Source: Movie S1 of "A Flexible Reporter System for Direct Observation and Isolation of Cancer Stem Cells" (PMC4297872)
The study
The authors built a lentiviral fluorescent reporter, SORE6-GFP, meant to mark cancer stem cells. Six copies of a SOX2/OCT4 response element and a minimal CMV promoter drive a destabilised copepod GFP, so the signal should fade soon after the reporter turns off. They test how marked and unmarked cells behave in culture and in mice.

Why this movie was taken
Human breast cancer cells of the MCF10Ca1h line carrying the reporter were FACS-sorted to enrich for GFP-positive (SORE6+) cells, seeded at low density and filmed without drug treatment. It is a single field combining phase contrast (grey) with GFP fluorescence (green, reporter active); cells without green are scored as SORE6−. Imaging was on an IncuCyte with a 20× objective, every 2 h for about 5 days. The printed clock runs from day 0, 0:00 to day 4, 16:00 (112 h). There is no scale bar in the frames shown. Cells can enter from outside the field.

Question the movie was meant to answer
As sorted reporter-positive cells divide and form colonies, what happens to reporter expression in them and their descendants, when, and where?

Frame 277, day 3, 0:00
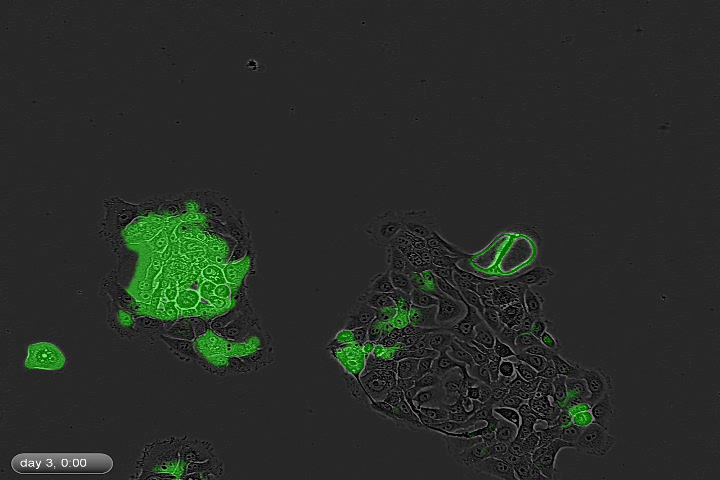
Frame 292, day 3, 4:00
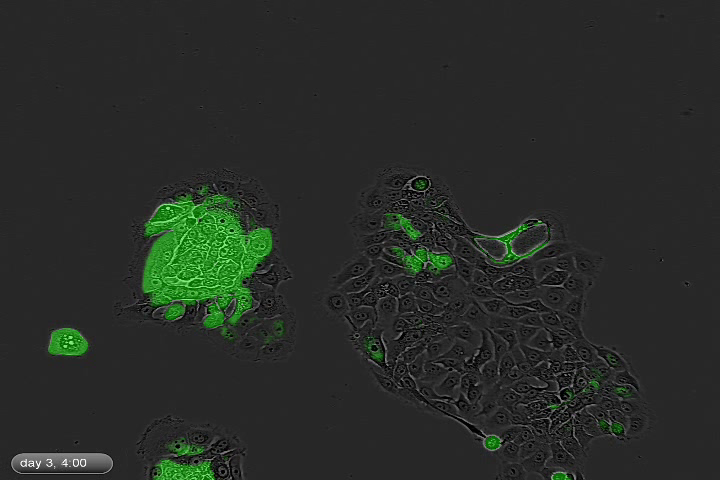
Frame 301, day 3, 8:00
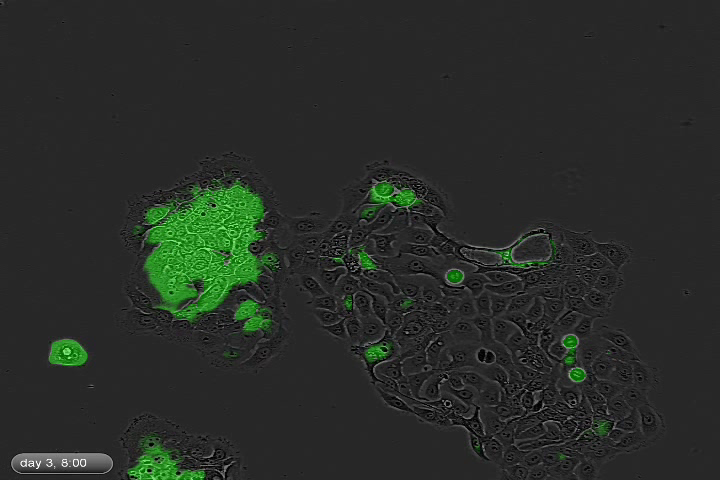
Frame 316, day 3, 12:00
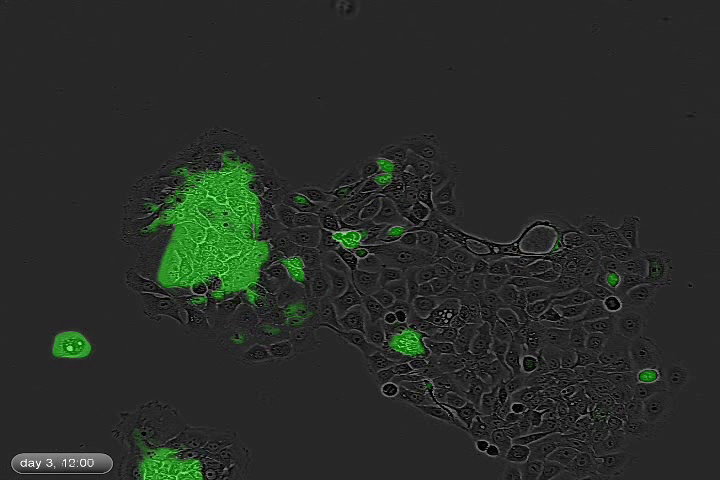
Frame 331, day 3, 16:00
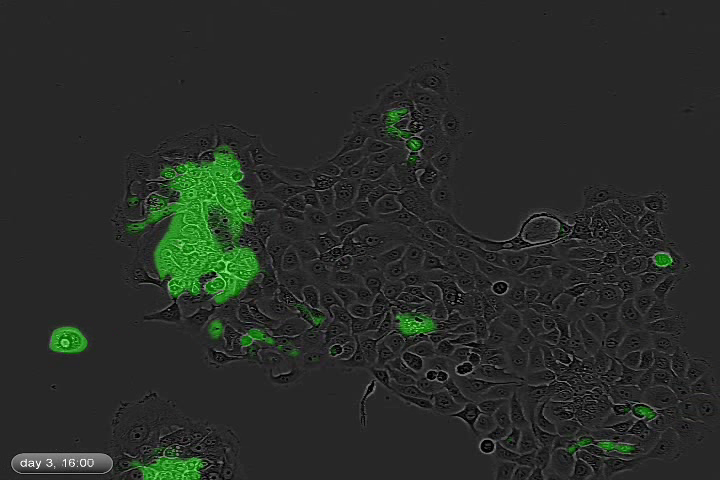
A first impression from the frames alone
Reporter loss follows contact with the SORE6− sheet and starts on the sheet-facing side of the island. Frames: the dark sheet reaches the round lone cell at about 70–72 h, when its lit area starts to shrink; it has no visible GFP by 92 h. The dark rims of sheet and island meet at about 80 h, and the island's interior first looks dim at 82–84 h. The interior hole then opens in the sheet-facing half (86–92 h), while the longest-lasting positive strip lies on the far flank and becomes a crescent curving away from the sheet (98 h). The angular cell, never touched by the sheet, stays lit. Inference: dark cells may impose shutdown on SORE6+ neighbours by contact or a short-range secreted signal. Against this: the island already had dark edge cells at 48–52 h, a dark pocket also forms at its lower edge, the mixed cluster darkened without such contact, and one bright flat patch persists near the sheet at 100–104 h. Two contact events could coincide by chance.

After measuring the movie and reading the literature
Green stem-cell marker fades after colonies meet
One green-marked colony and one lone cell went dark after a sheet of unmarked cells reached them, but a second colony had already darkened without meeting another colony, so the movie does not show that contact switches the marker off.

The causal step, dark cells switching off green neighbours, was not tested and cannot be here: the display is clipped and only one island and one lone cell met the sheet, in one field.

What is seen is largely as described. The island meets the sheet at 80 h. Its green area had flattened from about 68 h and falls from about 11,600 px at 86 h to 1,200 at 104 h. The facing sector drops from 0.96 to 0.36 of its 80 h value between 86 and 88 h and is nearly empty at 96 h, while six other sectors keep 0.46-0.82. But loss does not begin at the touching edge: a patch inside dims first and opens as a hole with lit cells between it and the sheet, and another pocket opens at the lower edge. A touch signal from the sheet should have hit the outer lit cells first (inference).

Other colonies cut both ways. The mixed cluster, the only other colony in full view, fell from 6,462 to 2,510 green px between 56 and 68 h before meeting another colony. It held dark cells from the start, so it argues against the sheet being necessary, not against every dark neighbour. The bottom colony lost its visible green while still 37-55 px from the sheet, but only at 88-100 h, together with the island. Its earlier fall in fraction was dilution. It is cut by the field edge, and a small lit patch is back at 110-112 h. The synchrony would fit colony age or a change in the whole dish.

The lone vacuolated cell is the best case for contact: steady until 66 h, touched at 66-70 h, dark by 84 h. One untouched cell stayed lit. Yet the touched cell is drawn into a thin film as it dims, and dark cells on this display are indistinguishable from bare plastic. By eye, roughly 13 of 18 rounded cells in the sheet were green at 92 h, and about 10 of 23 at 104 h, while nearly all flat cells were dark, so some 'dark' cells may be dim and flat.

I favour colony-autonomous return toward the negative state (about 50%), with thinning and contact each about 20%. The authors show this event in Figure 2D and say contact is followed by rapid loss; side bias and signalling are not discussed. Literature points both ways: stem-like breast cancer cells limit themselves through DKK1, and macrophage contact turns this reporter on. The central event is in print; the cause is open.

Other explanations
1. Contact or short-range shutdown by dark cells (about 20%). For: 2 of 2 sheet-contacted objects lost green afterwards, 1 of 1 untouched lone cell stayed lit; east and northeast empty first. Against: mixed cluster (1 of 1) fell without the sheet; interior hole; bright patch among dark cells at 100-104 h; a large green mass beside dark cells at 110-112 h stays lit, though watched only briefly. Lit island cells already touched their own dark rim. A version in which any dark neighbour acts is not excluded.
2. Spreading and thinning below the display floor (about 20%; likely contributes to the lone cell). For: clipped display; the lone cell thins as it dims; by eye at 92 h roughly 13 of 18 rounded cells in the sheet area are green while nearly all flat ones are dark. Against: at 104 h only about 10 of 23 rounded cells are green (by eye); crowded interior island cells also darken.
3. Invasion or replacement by dark cells (about 5%). For: dark cells multiply and spread; authors suggest faster growth. Against: the interior patch dims in place, enclosed by lit cells. Cells not tracked singly.
4. Bleaching, focus or other (about 5%). Against: angular cell stays at ceiling and a bright mass enters at the end.

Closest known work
Nearest: PMC4297872 (source, opened), same event in the same movie; contact followed by rapid loss is in the Figure 2D legend. Left as new: only the facing-side bias, interior start, lone-cell timing and the mixed cluster as a counter-example, in one field.
PMC8927306 (opened): sorted ALDH+ breast cancer cells rapidly yield ALDH- cells; the stem-like cells' own DKK1 shrinks the stem-like pool, while ALDH- cells or their medium raise it somewhat. Same: self-limiting enriched population. Differs: sign opposite to the claim; ALDH, no spatial time-lapse.
PMC6826291 (opened): luminal contact restrains basal stem-cell activity in mouse prostate organoids. Differs: normal prostate, no SOX2/OCT4 reporter.
PMC8674234 (opened): macrophage contact turns the SORE6 reporter on via Notch-Jagged. Same reporter; opposite direction, different partner.
PMC11628624 (opened): Notch represses SOX2 via HEY factors in triple-negative breast cancer; a possible route. No co-culture in passages read.
PMC6769476, PMC7072720, PMC11438702: abstracts only.

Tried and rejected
My first use of the bottom colony was too strong: its early fall in green fraction is dilution by dark cells, and a strip common to all stage positions shows no sustained area loss until after 86 h. Bleaching and focus rejected by the angular cell. Stage drift and jumps at 46 and 54 h handled by registration. True GFP intensity not recoverable from the clipped overlay. Sector counts use a fixed centre and include motion. No per-cell tracking at 2 h. Rounded-cell counts are approximate and by eye. First script failed on a missing module.

